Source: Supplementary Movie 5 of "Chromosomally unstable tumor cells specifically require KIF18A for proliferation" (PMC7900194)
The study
The authors use siRNA to deplete kinesin motor proteins, including KIF18A, which limits microtubule growth in the mitotic spindle. They compare chromosomally unstable tumour cell lines with near-diploid lines, looking at proliferation, mitosis and spindle structure.

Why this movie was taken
It follows centrosomes in a live mitotic MDA-MB-231 cell (human triple-negative breast cancer line) treated with KIF18A siRNA and 20 µM monastrol. Monastrol inhibits the kinesin KIF11 and so prevents a two-poled spindle, giving a monopolar one. The cell expresses mRFP-pericentrin, which labels centrosomes; it is shown in greyscale as bright signal on black. DNA and microtubules are not labelled. Single panel, 200 by 200 pixels, 144 frames. Images were taken every 2 min (played at 7 frames per second), so the file spans a little under 5 h if no frames were dropped. No clock or scale bar is apparent in the first and last frames, and the pixel size is not given.

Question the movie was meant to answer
How do the number, shape and arrangement of the pericentrin-labelled spots behave over time in a KIF18A-depleted cell that cannot form a bipolar spindle?

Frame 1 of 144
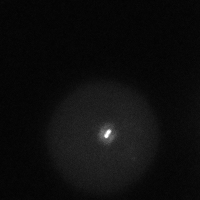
This cell is arrested in mitosis around a single pole: its two centrosomes sit side by side near the middle of a fully rounded cell, whose outline shows because dilute mRFP-pericentrin fills the cytoplasm. Pericentrin is a scaffold of the pericentriolar material, the matrix around the centrioles that holds γ-tubulin and nucleates microtubules. Normally KIF11 slides antiparallel microtubules apart and drives the centrosomes to opposite poles, while KIF18A damps the growth of microtubule plus ends at kinetochores. Here monastrol blocks the sliding, so the centrosomes stay together, and KIF18A has been depleted, so kinetochore microtubules are probably longer and less restrained. With no bipolar spindle to pull on the pole from two sides, the movie asks whether the pericentriolar material stays intact or breaks up.

At the start it is intact. Pericentrin forms one compact, short rod with slightly swollen ends, most likely two touching centrosomes, though centrioles are not labelled and the count is an inference. A fainter halo surrounds the rod, probably pericentrin carried on the microtubules near the pole, or small satellites around it; out-of-focus light could add to it. I see no clear separate fragments. Chromosomes, unlabelled, would be expected in a ring around this pole.

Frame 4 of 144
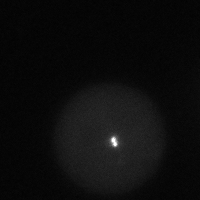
The two centrosomes stay bound together at the single pole but swivel, turning their shared axis by roughly 50° in 6 min, most of it in the first 4. The pericentrin rod now resolves into two touching lobes, which supports the earlier reading of two adjacent centrosomes. They have barely separated, as expected with KIF11 sliding blocked, and part of the clearer waist may only be the pair tilting relative to the view. The turning probably reflects uneven pushes and pulls from astral and kinetochore microtubules, since no opposite pole holds the axis in place.

The halo persists through the swivel, then shrinks within a single 2-min step to a narrow glow hugging the lobes. Pericentrin may have been drawn in along microtubules by dynein, but so abrupt a loss could equally be a focus change, so I would not call it recruitment. No separate pericentrin fragments have appeared, so the pole still looks intact.

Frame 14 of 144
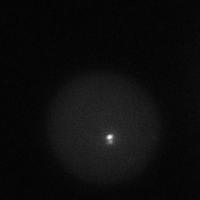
The two centrosomes remain held at one pole, but the pair rocks and probably tips in depth, so the pole is mobile without splitting. Their shared axis swings one way and back within about 6 min, so the earlier swivel looks like part of a rocking motion rather than steady rotation. The pole also wanders within the round cell, ending a little farther from its centre, as expected if unequal astral pushing or dynein pulling is not balanced by a second pole.

From about 10 min into this interval one centrosome's pericentrin signal fades first, then both blur into a dim spot, and only its partner sharpens again, leaving a bright lobe beside a weak, diffuse one. That partial recovery favours movement through focus over loss of scaffold, although real pericentrin loss or loosening at the weaker centrosome remains possible. The brighter lobe is slightly elongated, but no separate fragment has clearly left the pole.

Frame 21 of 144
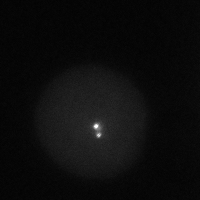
The two centrosomes now loosen from each other, the first clear parting of the pair, though they still share one pole region. The weak centrosome's pericentrin sharpens within about 4 min while the two still touch, so its earlier fading was mostly a shift in depth rather than scaffold loss. From there the gap widens steadily, roughly doubling their spacing over the 14 min. Both stay fairly sharp as they part, which favours real separation over tilting alone. The spacing remains less than about a tenth of the cell's diameter, so this is not a bipolar spindle. Residual KIF11 activity, KIF15 or dynein pulling on astral microtubules could each supply the modest force.

In the last few minutes a dim patch of pericentrin appears beside the brighter centrosome, and the smaller one looks grainy, with more than one bright point. This could be early loosening of the scaffold, satellites, or centriole-associated pericentrin coming into focus; no distinct fragment has detached.

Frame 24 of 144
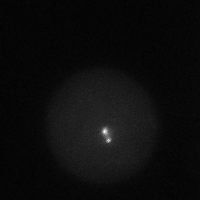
The two centrosomes stop moving apart: their spacing holds steady over these 6 min, so the forces that parted them are now balanced or resisted by shared microtubules and residual linkage. The pole shifts mainly because the whole round cell drifts, so this is not new migration of the centrosomes inside it.

The larger centrosome's pericentrin changes from a compact, bright core to a dimmer, wider one, mostly between 2 and 4 min, and the dim patch beside it now reaches toward its partner as a faint bridge. This could be the pericentriolar material loosening under microtubule pull, or pericentrin carried on microtubules between the two. Because the smaller centrosome stays sharp while the larger one softens, a tilt of the pair in depth is an equally good explanation. The smaller one's grains persist but rearrange between frames and are only a few pixels wide, so they are weak evidence of fragmentation. No piece has detached.

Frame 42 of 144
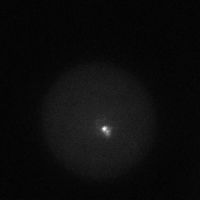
The single pole is still mobile rather than opening into two: the centrosomes hold a short, fluctuating gap for about 30 min, peaking at roughly a tenth of the cell's diameter, then come back together in projection within the last 6 min. The pair's axis also swings by some 45° one way and further back again during the final 12 min, as expected of a pole with no opposing partner to anchor it. The earlier parting was therefore not the start of steady separation. Dynein and minus-end crosslinkers probably draw the centrosomes together, but one is now dim and blurred, so tilting in depth could explain much of the shortening.

The smaller centrosome's pericentrin spreads into a faint patch, elongates, then regains a compact form, which argues against lasting scaffold breakup. The pair now looks lumpy, with a weak haze to one side. This could be loosened pericentriolar material, satellites or defocus; no fragment has clearly detached.

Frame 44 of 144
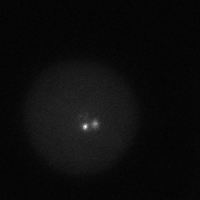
The two centrosomes reopen their gap almost at once, returning to a little under a tenth of the cell's diameter, with most of the increase in the first 2 min. That is about the earlier maximum, so the recent closure was probably largely the pair tilting in depth, not lasting re-joining by dynein. Their axis swings about 70° in the same 4 min, most of it also in the first step. The pole otherwise shifts mainly with the drifting cell, and this is still one mobile pole without a bipolar spindle.

The brighter centrosome keeps a compact pericentrin core, whereas its partner is broad and diffuse, from loosened matrix or from lying out of focus. The weak haze beside the brighter centrosome now resolves into faint specks or strands, and it stays roughly in place while the partner swings round. It is therefore probably a separate pericentrin population, either satellites, pericentrin on microtubules or shed scaffold, but it is too dim to call fragmentation.

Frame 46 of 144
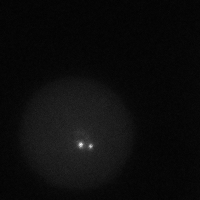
The two centrosomes keep their gap at a little under a tenth of the cell's diameter, so the reopened pole is neither closing again nor becoming bipolar. Their axis turns only about 20°, nearly all in the first 2 min, and then holds.

The partner's pericentrin goes from broad and diffuse to a small, compact core over the 4 min, which argues against loosened matrix in the last frame and for a centrosome that had been lying at another depth. Both scaffolds therefore look intact, and the count of two is now clear.

Most of the pole's displacement is the whole cell drifting, but the pair also ends slightly farther from the cell's centre, perhaps from unbalanced cortical dynein pulling or astral pushing. The faint specks stay on the side facing the cell's interior and blur into a soft haze as the partner sharpens. They probably lie at a different depth and could be satellites, microtubule-borne pericentrin or shed scaffold.

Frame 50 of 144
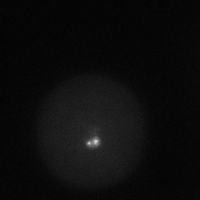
The two centrosomes collapse back together and the pair turns over, so the gap held at frame 46 was not a stable separation. Their spacing halves within 4 min, then partly recovers. Both keep visible pericentrin cores at closest approach, so real approach is plausible, probably through dynein or minus-end crosslinkers, though tilting in depth would also shorten the gap.

If the smaller, compact centrosome keeps its identity, it swings round its partner to nearly the opposite side, mostly between 4 and 6 min; at that sampling, the two could have been confused. The pole also moves inward toward the cell's centre over the first 4 min, consistent with shifting astral and cortical forces.

The larger centrosome shows an extra pericentrin lobe at 6 min, then a core inside a broad skirt that reaches toward its partner. This could be loosening matrix or defocus; no fragment has detached. The dim haze stays on the interior-facing side despite the turn, supporting a separate pericentrin population.

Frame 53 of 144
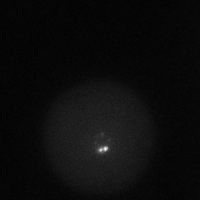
The two centrosomes stay paired at one pole, holding their gap for 4 min and then closing it by about a quarter in the last 2 min, with both pericentrin cores sharp. That favours a small real approach, perhaps by dynein or minus-end crosslinking, though tilting could contribute. Their axis barely turns, and the pole moves mostly with the drifting cell.

The larger centrosome loses its broad skirt within 2 min and becomes a compact core, so the skirt was more likely defocus than loosened scaffold, although rapid recompaction is possible.

The interior-facing haze resolves into a dim arc, with faint flanking strands and a distinct speck about an eighth of a cell diameter from the pair. Its overall reach hardly changes, so this looks like an existing population coming into focus rather than material newly shed. It may be pericentrin on microtubules, satellites or small scaffold fragments; without a microtubule label, I cannot distinguish these.

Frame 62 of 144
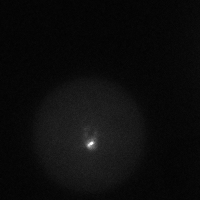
The two centrosomes go through a full close, open and close cycle in 18 min, so the single pole is still flexing rather than splitting. Their pericentrin cores merge within 4 min, part over the next 4 min to about 8% of the cell's diameter, somewhat short of the widest earlier gap, then close again and end as a short, two-lobed rod. A tether of shared microtubules and crosslinkers, with dynein drawing the pair together, could limit the opening. However, one partner dims as the pair opens and both sharpen as the gap narrows, so tilting in depth probably explains part of the cycle.

The closed pair again resembles the starting rod, now inside a broad pericentrin skirt. Similar skirts have come and gone, so this is not evidence of lasting scaffold loosening.

The interior-facing arc and its strands persist with nearly the same reach while the centrosomes rearrange. This strengthens the case for a stable separate population, probably pericentrin on microtubules, satellites or small fragments. The pole's displacement is mostly cell drift.

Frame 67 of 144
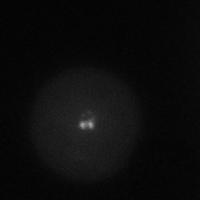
The two centrosomes reopen within the single pole as the pole moves back to the middle of the round cell. Their gap roughly doubles over the first 8 min, then levels off at about 7% of the cell's diameter. Without KIF11 sliding to drive them farther, shared microtubules and crosslinkers may hold them there, although tilting may contribute. This is below the widest earlier gap, so it does not by itself show a fixed limit. Their axis also turns by about 35°.

Unlike most earlier shifts, the recentering goes beyond drift of the whole cell: the pole moves inward by nearly a tenth of the diameter, mainly in the first 4 min. Astral pushing against the cortex or dynein pulling through the cytoplasm could do this.

Both pericentrin cores broaden in the last 2 min, and the brighter one dims to match its partner, with a haze bridging them. So simultaneous a broadening looks more like a focus shift than scaffold dispersal. The interior-facing arc persists but draws closer to the centrosomes, so its reach is less fixed than I suggested; gathering along microtubules or tilting could explain that. No fragment has clearly detached.

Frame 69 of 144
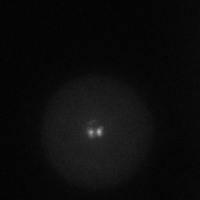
The two centrosomes hold their separation within the single pole, with a gap of about 7 to 8% of the cell's diameter and almost no turn of their axis. Opening and closing forces are therefore roughly balanced for these 4 min. The pole stays near the cell's centre, moving almost entirely with the drifting cell, so the recent recentering has lasted.

The haze bridging the two pericentrin cores thins, mostly in the first 2 min, so they are better resolved, which supports defocus rather than scaffold dispersal in the last frame. The bridge does not vanish: the signal between them is still nearly half of each core's. Each core now sits in an uneven, lumpy skirt, and one centrosome has a short tail. This could be loosely packed pericentriolar material under microtubule pull, but the lumps rearrange between frames and none detaches.

The interior-facing arc shifts stepwise along the pair, ending nearer the other centrosome, although the pair barely rotates. Its pericentrin therefore seems partly free of both centrosomes, perhaps satellites or material on moving microtubules, unless different parts simply came into focus.

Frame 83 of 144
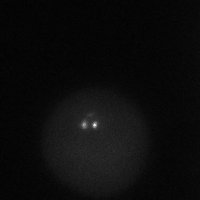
The still-monopolar spindle makes its largest excursion so far: the pole stays near the middle of the cell for about 18 min, then moves toward one side by roughly a fifth of the cell's diameter over the last 10 min. The rounded cell drifts little in that direction, so the pole itself has moved, unless the whole cell rolled. Dynein at the nearer cortex could be pulling astral microtubules with no second pole to oppose it.

The centrosomes' gap fluctuates between about 7 and 10% of the cell's diameter, ending near its usual upper limit, so they travel as a linked pair. Both pericentrin cores end sharper, with less skirt; the scaffold is not visibly breaking up under this load.

The faint arc keeps nearly its former distance and leads the moving pole, so it now faces the nearer cortex and my "interior-facing" label no longer applies. Although it shifts along the pair, it is probably tethered to the pole, perhaps by microtubules, rather than drifting free.

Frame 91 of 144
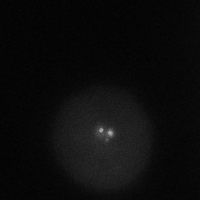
The pole returns to near the cell's centre as its two centrosomes close together and then part again, so the excursion did not lead to a bipolar spindle. The pole stays off-centre for the first 6 min, then moves inward by about a tenth of the cell's diameter, mostly over the next 4. This exceeds whole-cell drift, and probably reflects a shift in cortical dynein pulling or astral pushing.

During that inward move the gap shrinks to under half its starting size, then reopens to about 9% of the diameter, again near the usual limit. The two pericentrin cores exchange appearance, the broader becoming compact and the compact one spreading, which suggests tilting in depth as well as real approach.

The cortex-facing arc fades as a diffuse halo surrounds the closed pair. By the end, a separate dim speck lies beside the larger centrosome on the interior-facing side. It could be the arc's pericentrin carried round with the pole, a satellite or a small scaffold fragment; I cannot see it detach.

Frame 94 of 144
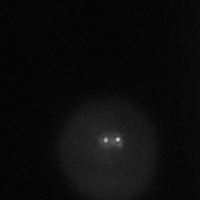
The two centrosomes move farther apart than at any earlier point, so the gap of about a tenth of the cell's diameter was not the fixed ceiling I proposed. Their spacing rises at every step, by about a quarter over 6 min, to roughly 12% of the diameter. Both pericentrin cores end compact and sharp, which favours real separation, though flattening of a tilted pair may contribute. The pole is still far from bipolar. Residual KIF11, KIF15 or astral pulling could supply the force. Their axis turns nearly 30° in the first 2 min, then partly back, while the pole travels mainly with the drifting cell.

The larger centrosome passes from a broad core through a lumpy, almost ring-like one to a compact spot within 4 min, more like refocusing than scaffold breakup. The dim speck stays beside it but blurs into a patch on its outer flank. Faint pericentrin now surrounds and bridges both cores, perhaps microtubule-borne material or loose matrix; no fragment has clearly detached.

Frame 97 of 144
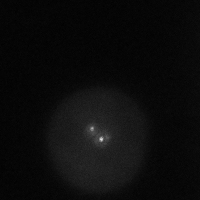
The two centrosomes spread slightly farther still, while their axis turns steadily by about 50° in one direction over the 6 min. The gap first dips, then widens to about 14% of the cell's diameter by 4 min and holds, the largest so far but still far short of a bipolar spindle. The smaller centrosome dims as the gap grows, perhaps by shifting in depth, so their true separation could be larger. The pole moves mostly with the drifting cell.

The faint pericentrin around the pair, shared and bridging at the start, ends as two halos, one per centrosome, with a dim gap between. Each centrosome is therefore probably gathering its own microtubule-borne pericentrin, as two partly independent asters would.

The patch beside the larger centrosome resolves into a dim speck and swings around it against the pair's rotation. It is thus probably not rigidly attached, perhaps a satellite or small scaffold fragment, unless a different patch came into focus. Both main cores stay compact.

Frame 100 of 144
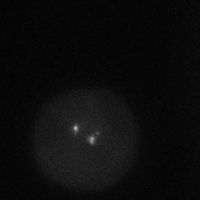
The two centrosomes spread to their widest gap yet, so separation is continuing although the spindle is still far from bipolar. Their spacing jumps from about 14 to 16% of the cell's diameter in 2 min, pauses, then reaches about 19%. The axis turns only modestly and both centrosomes stay visible, so tilting alone is an unlikely cause. Residual KIF11, KIF15 or astral pulling could drive this.

Pericentrin also forms a distinct third focus, the clearest sign so far that one centrosome is fragmenting. The speck beside the larger centrosome is first drawn out on a faint strand, then stands apart across a darker gap by 4 min and persists, 8 to 10% of the diameter from its neighbour's centre. Because it was already beside this centrosome, a piece of scaffold pulled out along microtubules is more likely than a satellite newly in focus. It could also be a disengaged centriole with its own pericentrin. Both occur in RPE1 cells held in monastrol for hours (PMC5474744), so the arrest itself, and not only KIF18A loss, could be the cause. The focus stays close, so it is probably still tethered.

The larger centrosome's core turns broad and lumpy, while the smaller one elongates, then sharpens with a dim spot below. Both wide halos have faded. These changes could reflect loosening matrix under load, or partly a focus shift.

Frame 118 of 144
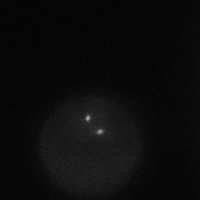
The third pericentrin focus stays apart from its centrosome for most of this interval and then merges with it in projection, while the two main centrosomes stop separating but keep flexing. Their gap falls from about 19 to 12% of the cell's diameter within 4 min, then swings repeatedly between about 12 and 19%, ending near 17%. Shared microtubules, crosslinkers and dynein probably still restrain the pair against outward forces that win briefly; tilting may contribute.

The third focus first moves outward, from about 8 to 12% of the diameter from its neighbour's centre within 4 min, and remains discrete to 22 min as it drifts back to about 7 to 9%. It blurs with the centrosome at 24 to 26 min, shows again as an abutting lobe at 28 to 32 min, and then is lost in one elongated core. More than 20 min as a separate body makes a real fragment, or a disengaged centriole with its own pericentrin, more likely than a flicker of focus. Reeling-in along microtubules by dynein would explain the return and supports a tether, although overlap in projection could look the same. Its parent centrosome condenses from a broad, lumpy body to a compact core by about 14 min, so losing a piece did not disperse the rest. The other centrosome spreads briefly, then recompacts, so its frame-100 lower spot was probably not a lasting fragment.

The pair also moves gradually off-centre, by about 15% of the diameter beyond whole-cell drift, perhaps from unbalanced cortical pulling.

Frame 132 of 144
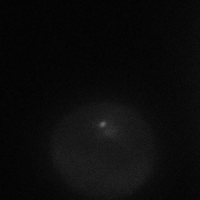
The two centrosomes draw back together from their partial separation, but by repeated flexing rather than a steady approach, while the pole stays off-centre and moves mostly with the drifting cell. Their gap drops from about 17 to 11% of the cell's diameter in the first 2 min, swings between about 11 and 18% with its widest point at 16 min, then shrinks to about 10%, within the range seen before the widest parting. The pair's axis ends almost unturned. Dynein and shared microtubules could be reeling the pair in, but tilting in depth probably contributes.

The larger centrosome's pericentrin goes from a compact core to a broad, dim patch by 10 min. It partly condenses at 18 min, just as the smaller centrosome blurs, then spreads again as the smaller one sharpens. This exchange fits the pair rocking through focus better than lasting scaffold breakup, although loosened matrix at the larger centrosome remains possible. No third focus is distinguishable, but a fragment could be hidden in this blur, so I cannot confirm that the earlier one has stably rejoined.

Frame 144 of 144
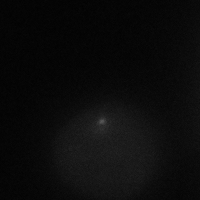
The cell ends the movie, nearly 5 h after it began, still rounded and with its centrosomes on one side: I see no second pole opposite them and no cleavage furrow. Anaphase itself could not be seen, because the chromosomes are unlabelled. In other cells, monastrol leaves kinetochores with too little tension and holds mitosis through the spindle checkpoint (PMC3824705), though this movie does not report checkpoint activity.

The pole remains flexible. The two centrosomes nearly merge by 4 to 8 min, then reopen to about 10% of the cell's diameter by 16 min as their axis turns some 45°, mostly between 8 and 12 min. The pole also edges toward the nearer cortex, perhaps pulled by dynein, but the cell outline blurs too, so rolling or a focus change could contribute.

Both pericentrin signals soften at 20 min and one core recovers by 24 min, favouring defocus over dispersal. The other centrosome remains a faint patch, so loosened matrix or a hidden fragment cannot be excluded. Overall, one extra pericentrin focus formed and later merged, a limited fragmentation that did not go on to scatter the pole, and the final count is uncertain.

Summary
Pericentrin scaffolds the microtubule-nucleating matrix of centrosomes. KIF11 normally slides microtubules to separate them, while KIF18A restrains microtubule growth. With both impaired, this cell stayed rounded, with its centrosomes together on one side and no cleavage furrow, for nearly 5 h.

Two pericentrin foci, probably two centrosomes, began as a touching rod (0 min). They first parted by about 40 min, then opened, closed and swivelled, mostly within a tenth of the cell's diameter until about 180 min. A speck then appeared beside one centrosome (178 min), was drawn out on a strand (194 min) and stood apart as a third focus as the main gap widened to about 19% (198 min). The third focus stayed discrete until about 220 min, abutted its neighbour until 230 min, then merged with it in projection, while the main gap swung between 12 and 19%. After further swings, a partial closure (262 min) and reopening, the brighter core ended nearly 60% of the way from the cell's centre to its cortex, with its partner dim and blurred (286 min).

Dynein, shared microtubules and residual outward forces probably competed without an opposing pole to balance them. These forces are inferred; tilting and focus shifts account for some changes.

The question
The movie answers this partly. The number goes from two foci to three, then to two or an uncertain count. The shape goes from a rod (frame 1) to lumpy, overlapping bodies (frames 42 and 62) and two compact cores (frame 94). Most broadening reverses, and the partners often sharpen and blur alternately, so defocus explains much of that shape change. It does not readily explain the third focus, which is already beside its centrosome from frame 90, moves out to about 12% of the cell's diameter and is discrete for over 20 min (frames 99–111). This is the movie's best evidence that a centrosome fragments in a monopolar cell, so two opposed poles are not required. The fragmentation is limited: one piece, apparently regained, with no progressive scattering. Frame 144 shows one distinct focus and a faint patch.

The cause stays open. In RPE1 cells, monastrol arrest alone fragments pericentrin within 1 h, and much more by 4 h (PMC5474744). This is one cell with no centriole or microtubule label, and none of the companion movies is described as a monastrol-only pericentrin control, so KIF18A's share cannot be judged.

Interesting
The third focus appears on a faint strand and later seems to rejoin its centrosome (frames 98–117). Pericentriolar matrix may be pulled out and reeled back reversibly, or a centriole may have disengaged. I am moderately confident that it is a separate body, less so that it truly rejoined. Centrin, γ-tubulin, PCM1 and microtubule labels, with a monastrol-only control and acute dynein inhibition, could separate these explanations.

The centrosomes' usual spacing range gives way after about 180 min (frames 91–100), then partly returns. A tether may have weakened, or KIF15 or residual KIF11 activity may have gained ground. I am fairly confident in the widening, but not its cause. Three-dimensional tracking with KIF15 depletion or higher monastrol doses would test this.

A faint pericentrin arc follows the pole while shifting along the pair (frames 53–83; seen in frame 62). It could be microtubule-borne pericentrin, satellites or scaffold fragments. I am fairly confident it is a separate population, but not of its identity. Microtubule and PCM1 imaging, plus brief nocodazole treatment, would help.

